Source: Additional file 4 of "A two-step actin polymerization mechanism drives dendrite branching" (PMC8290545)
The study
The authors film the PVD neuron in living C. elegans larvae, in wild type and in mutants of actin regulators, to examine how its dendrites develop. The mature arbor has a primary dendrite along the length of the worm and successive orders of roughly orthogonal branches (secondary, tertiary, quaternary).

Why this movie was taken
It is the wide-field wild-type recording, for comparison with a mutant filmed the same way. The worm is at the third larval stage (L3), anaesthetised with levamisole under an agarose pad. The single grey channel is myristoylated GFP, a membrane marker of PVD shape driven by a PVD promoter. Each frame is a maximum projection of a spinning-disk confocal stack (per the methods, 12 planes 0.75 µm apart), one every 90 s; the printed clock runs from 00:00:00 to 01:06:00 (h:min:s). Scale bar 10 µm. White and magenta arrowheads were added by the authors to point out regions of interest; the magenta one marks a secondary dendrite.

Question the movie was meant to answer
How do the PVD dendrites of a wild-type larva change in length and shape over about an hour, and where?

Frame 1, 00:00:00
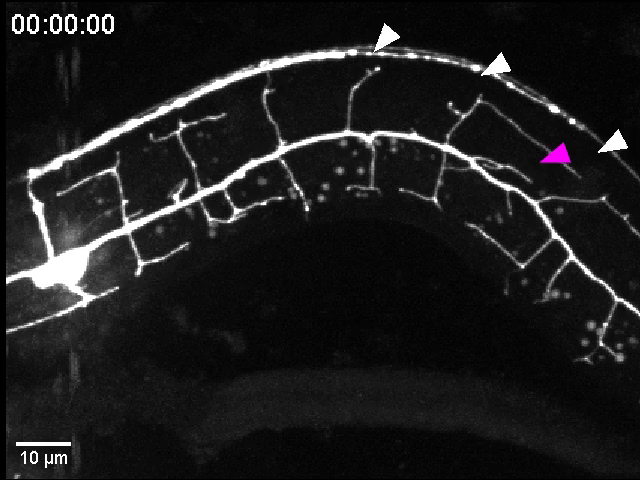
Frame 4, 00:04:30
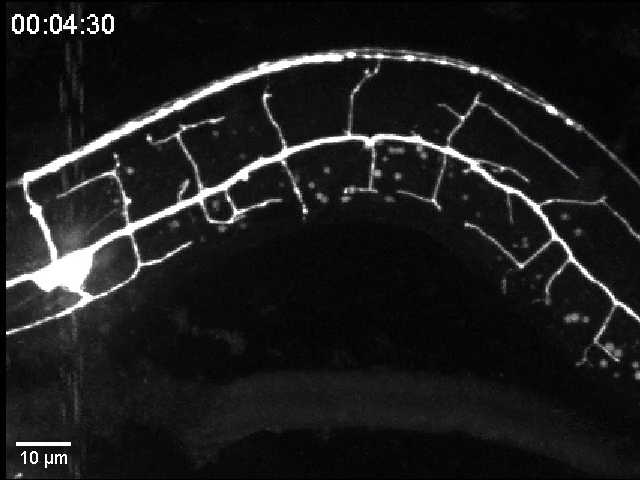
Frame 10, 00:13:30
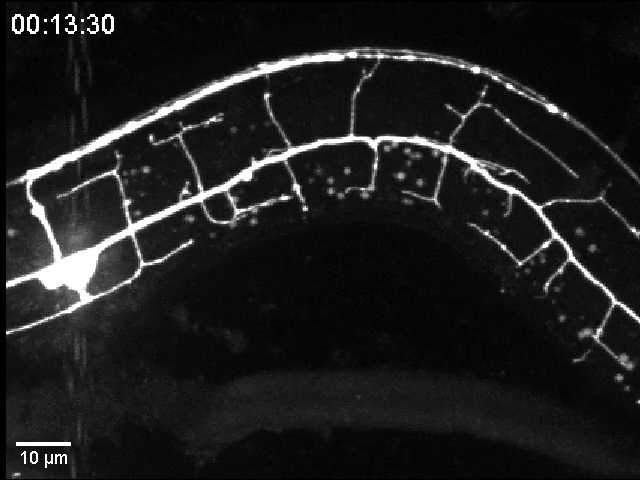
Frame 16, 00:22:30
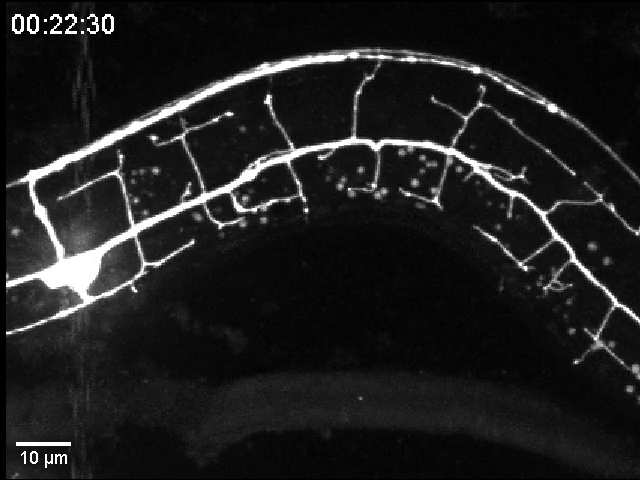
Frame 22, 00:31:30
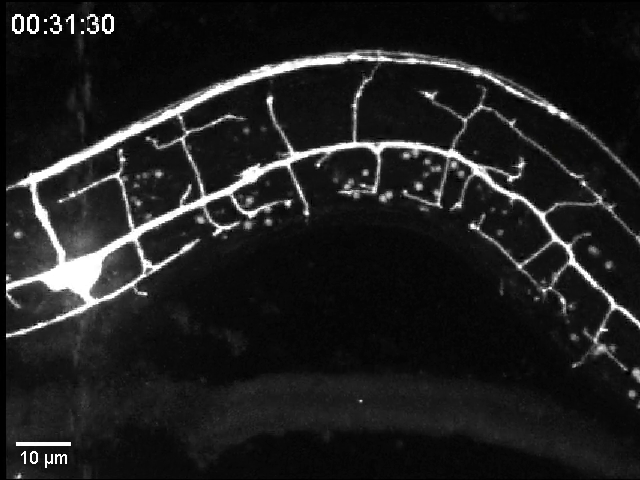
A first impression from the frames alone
Round bright spots become more numerous and brighter over the hour, often near remodelling dendrites. The notes call these spots autofluorescent gut granules and treat them as constant. Near the soma, the first frame shows few. A row is clear by about frame 10, a cluster by about frame 19, and bright discrete spots by the end. Autofluorescence might be expected to bleach or stay steady. Possible causes are gut granules moving into the projected depth, light-induced lysosomal change, display scaling, or PVD membrane shed during branch pruning and taken up by the skin. The last would be new here and would mean that retraction leaves debris carrying the membrane marker.

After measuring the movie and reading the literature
Glowing granules drift beneath the neuron and brighten
Round spots in this worm movie do become brighter and easier to count over an hour, but most of them (57 of 64 followed) slide the same way past a nearly still nerve cell, so they look like the worm's own glowing granules, probably in the gut, and not bits shed by the dendrites.

The tests that would decide this, a sibling without the transgene, single planes and gut markers, are not in the files. What follows rests on motion, brightness and one mutant movie.

A maximum projection through 9 um of a worm records whatever glows in the GFP channel, not only PVD. The question was whether the round spots that multiply between the branches are something the neuron leaves behind.

The increase is real in this movie. Isolated spots above a middling threshold go from 34 to 57, bright ones from 14 to 28. Of 60 spots fitted one by one, 51 brighten, by a median 1.35-fold with unchanged width; nine do not. Spot-free tissue around them rises only 1.10-fold, although a dim unlabelled arc below rises 1.42-fold. A simple change of display gain would have raised all of it equally.

What separates the spots from the neuron is motion. Against locally registered dendrites, 57 of 64 spots slide the same way along the worm, and 17 of 19 long tracks do, by a median 5 um; dendrites shift a median 2 pixels. PVD dendrites are attached to the skin (established knowledge), so a sliding layer is inferred to lie deeper, most simply in the gut. Seven tracks do not slide, and some of these may be dendrite tips.

Sliding also accounts for much of the apparent link with remodelling. Spots vanish under a branch and come out beyond it; at the first dorsal secondary this can be watched. New tracks start on former dendrite sites in 5 of 45 cases, more than the 1.2 expected, which counts for shedding; but 5 of 24 tracks end at dendrites too.

In the gex-3 mutant, with a sparse and nearly static arbor, 76 of 103 tracks brighten, and spots more than 20 pixels from any dendrite go from 13 to 57. Whether they slide could not be settled.

The paper does not mention or plot the spots, though similar ones are visible in Figs 1A, 3A and 6A. Gut granules are known to glow in the GFP channel, to flash in blue light and to brighten in toxic stress.

So: brightening and sliding are seen, in one wild-type animal; brightening in one mutant. Gut identity is inferred. The cause of the brightening, whether light, anaesthesia or entry into focus, is untested. Origin in the neuron is not supported for most spots, and a rare shed fragment is not excluded.

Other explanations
1. PVD membrane shed at pruning and taken up by skin: about 6% as the main source. For: 5 of 45 births on former dendrite, 1.2 expected. Against: 40 of 45 births are not there; 5 of 24 tracks end at dendrite, as passage beneath branches would give; two of the five births are at the first dorsal secondary where passage can be watched; 57 of 64 slide; rise in gex-3 far from dendrites. A rare shed particle is not excluded; moving hypodermal vesicles carrying marker are also not excluded by motion alone.
2. Display gain or bleach correction: about 12% as main cause of brightening. For: lower arc 1.42x, close to the spots; a background box and the top spots in gex-3 both rise about 3.4x. Against: a uniform gain would raise arbor tissue equally, but it rises only 1.10x; saturated area flat. It cannot produce the slide. Dendrites saturate, so their bleaching is untested.
3. Granules entering the projected depth: about 45% as contributor, about 25% as main cause. For: moving layer, some spots sharpen. Against: median width unchanged.
4. Light or anaesthesia changing lysosomes: about 55% as main cause of brightening. For: literature and the rise of the lower arc. Against: the published blue-light response is a brief flash followed by dissipation; illumination dose and stress were not measured here.
5. Noise or compression: rejected; tracks persist up to 43 frames.

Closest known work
Nearest: PMC12610399 (opened, passages). Gut granules in the GFP channel brighten sharply under blue light and dissipate; glo-1 dependent; seen in dauer, L2 and L4. Same: probable organelle, channel, larvae. Differs: events over about 1-2 s at about 5 frames/s. Left as new here: only a slow rise over an hour at 90 s sampling, in L3, with a slide past PVD, in uncontrolled 8-bit movies.
PMC10499889 (opened, passages): toxic benzaldehyde for 4 h induces granule autofluorescence, glo-1 dependent. Differs: chemical stress, young adults.
PMC11708769 (opened, passages): gut autofluorescence overlaps GFP emission. Differs: adults, not this time course.
PMC10023159 (opened, passages): touch-neuron exophers taken up by hypodermis become small vesicles; precedent for the debris rival. Differs: adult, touch neurons, not PVD pruning.
PMC4931842 (search result only): intestinal autofluorescence with age.

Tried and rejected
My first statement that diffuse tissue rises by the same factor as spots: withdrawn, because the box was contaminated and clean arbor tiles rise 1.10x. Uniform gain as main cause: weakened by the same tiles. Debris at retraction sites: 5 of 45 births, 5 of 24 deaths, passage seen. General focus sharpening: widths unchanged. gex-3 slide: two registrations disagree, not used. Bleaching of dendrites: not measurable, saturated. Close-ups: field too small.

